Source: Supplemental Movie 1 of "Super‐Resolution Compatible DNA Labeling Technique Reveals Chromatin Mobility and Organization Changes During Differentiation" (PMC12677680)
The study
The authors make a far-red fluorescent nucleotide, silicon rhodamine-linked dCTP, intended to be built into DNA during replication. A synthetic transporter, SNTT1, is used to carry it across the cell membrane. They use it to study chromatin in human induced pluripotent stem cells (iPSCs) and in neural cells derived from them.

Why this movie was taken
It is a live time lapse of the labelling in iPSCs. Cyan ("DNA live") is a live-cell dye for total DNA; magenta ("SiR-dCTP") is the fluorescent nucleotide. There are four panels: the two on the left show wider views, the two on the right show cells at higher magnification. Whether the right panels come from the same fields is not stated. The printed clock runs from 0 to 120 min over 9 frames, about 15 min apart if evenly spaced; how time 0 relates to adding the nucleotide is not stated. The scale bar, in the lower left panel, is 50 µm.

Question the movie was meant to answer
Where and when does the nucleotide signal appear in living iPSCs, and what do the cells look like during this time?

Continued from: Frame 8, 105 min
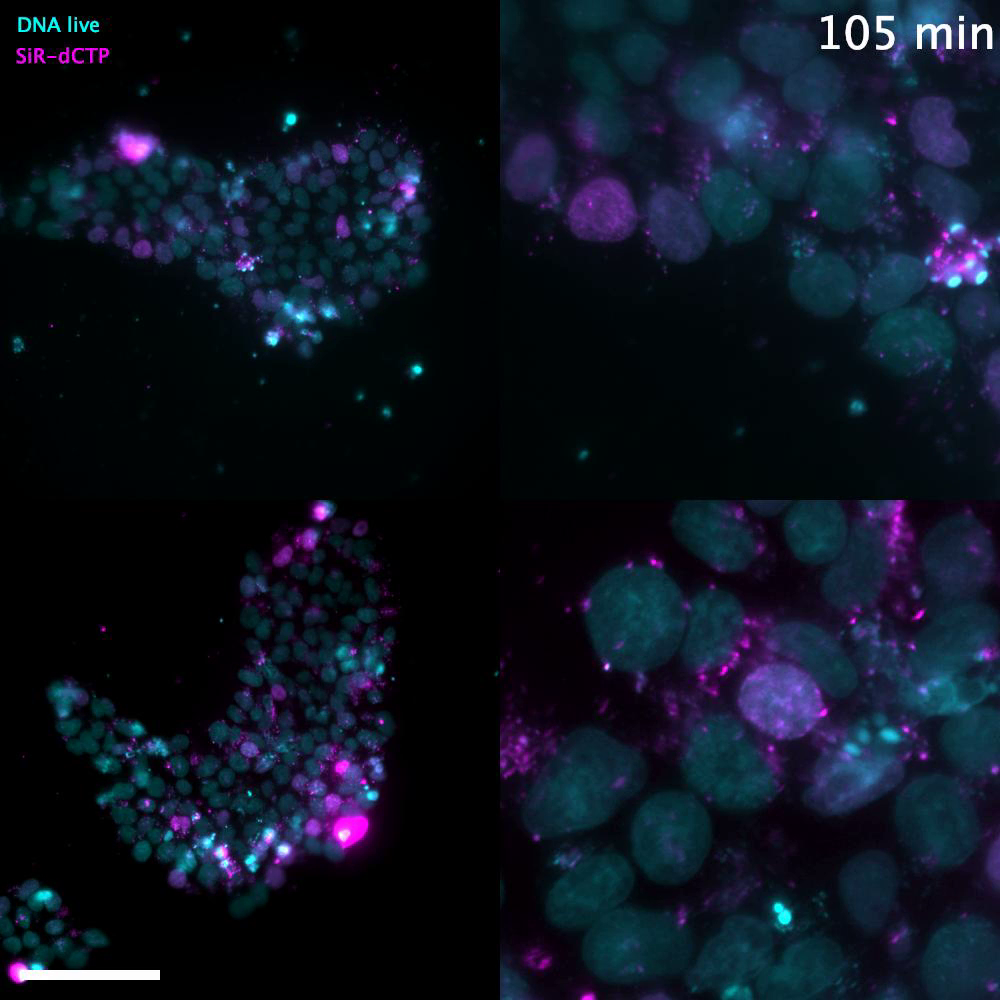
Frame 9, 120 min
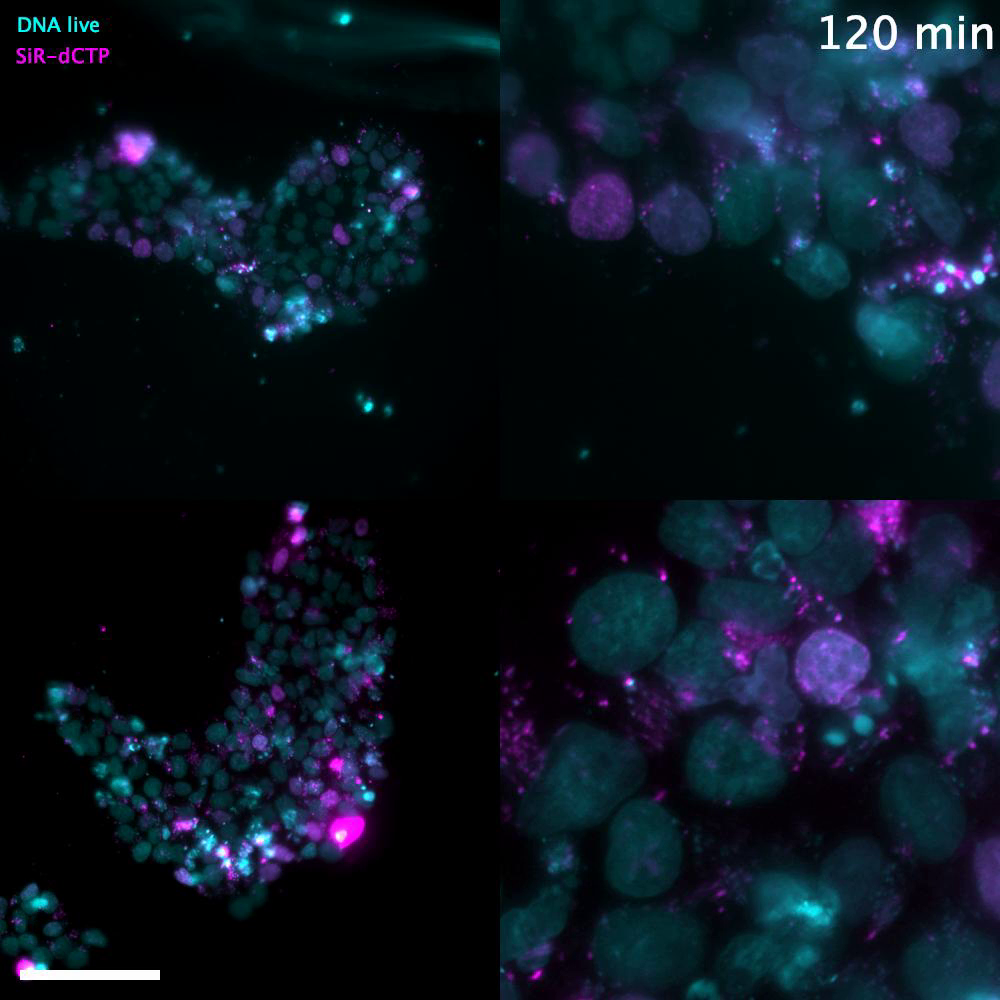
Cell death has now spread through both colonies. DNA-dense, lumpy bodies crowd the lower edge and left limb of one colony and the tip of the other, covering about 9–11% of the stained area against 5–6% at 75 min. In the other colony the cells at the concave margin have also pulled back and piled up, so the notch is deeper; retraction by stressed cells is likely, though a fibre drifting nearby may have disturbed them. In the magnified cells the dead-cell cluster has become a string of DNA-rich bodies, a blurred DNA-bright body overlies a neighbouring nucleus, and more DNA-bright, hollow or blurred material lies near the earlier apoptotic bodies.

The brightest SiR-dCTP nucleus has shifted by about three-quarters of its width, yet carries its label along as a rim and a network around darker patches, as at 15 min. That fits stable label in DNA seen through changing focus, and partly revives the idea of late-replicating chromatin at the envelope and nucleoli. Other labelled nuclei persist without clear recruits. The creased nucleus may be the faint, lobed one now on the far side of the bright nucleus, but a 15 min gap leaves this unproven. The coarse nucleus is still in interphase.

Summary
SNTT1 must carry SiR-dCTP across the membrane and release it. Polymerases at replication forks could then build it into DNA, so only S-phase nuclei should take up label. At 0 min the iPSC nuclei were unlabelled and two magnified cells were in mitosis. By 15 min the colonies held much SiR-dCTP as puncta beside nuclei, probably endosomes or aggregates, with a haze over cells and medium, and a minority of nuclei stood out above it. From 15 to 60 min the haze and the faint signal over other nuclei faded, while labelled nuclei kept a nearly constant excess to 120 min and no matched neighbour clearly gained any. This suggests an early pulse of incorporation followed by loss of unused nucleotide, which SNTT1-loaded cells are known to export (PMC10119924). One unlabelled cell went from a metaphase-like plate at 15–30 min to two chromatin masses at 60 min and decondensing daughters at 75 min. A few flooded cells broke up. One cell's chromatin became hollow and rimmed by 45 min and fragmented by 60 min, resembling apoptosis, and DNA-dense bodies roughly doubled between 75 and 120 min.

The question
Partly answered. SiR-dCTP appears between the 0 and 15 min frames, as perinuclear puncta in many cells and as lasting nuclear label in roughly a fifth to a quarter of nuclei. Most nuclei stay in interphase, at least one cell divides, and others die. Selectivity and retention through clearance of the haze favour incorporation during S phase. The movie does not prove it: there is no S-phase marker, polymerase block or transporter-free control, and unequal delivery could look similar. The magnified views are enlargements of the same two colonies, but nuclei rearranged as much between 0 and 15 min as over roughly the next 90 min or more. The true gap may therefore be longer than printed, or handling disturbed the cells, and the onset time is uncertain.

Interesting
1. Fewer nuclei are labelled than expected for pluripotent cells, which spend little time in G1 (about 15% of a 17 h cycle in human ES cells, PMC5720591). A short loading pulse should still mark every S-phase cell, so release from endosomes may be limiting, or natural dCTP may outcompete the label. The cause is a guess. An EdU pulse or PCNA reporter, with an endosome marker, would separate these.

2. Division and death run side by side. One cell completed mitosis in the wide view, so labelling does not block division outright, but DNA-dense bodies rose late in both colonies. Light, dye, transporter or nucleotide could be the stress, and some death is normal in iPSC cultures. Counting mitoses and cleaved caspase-3 with each component or illumination omitted would test it.

3. A nucleus beside apoptotic remains bent, rounded and bent again between 60 and 105 min. The bending is clear; softness, crowding or engulfment as its cause is uncertain. Faster imaging with membrane and actin markers, and raised lamin A, could distinguish them.

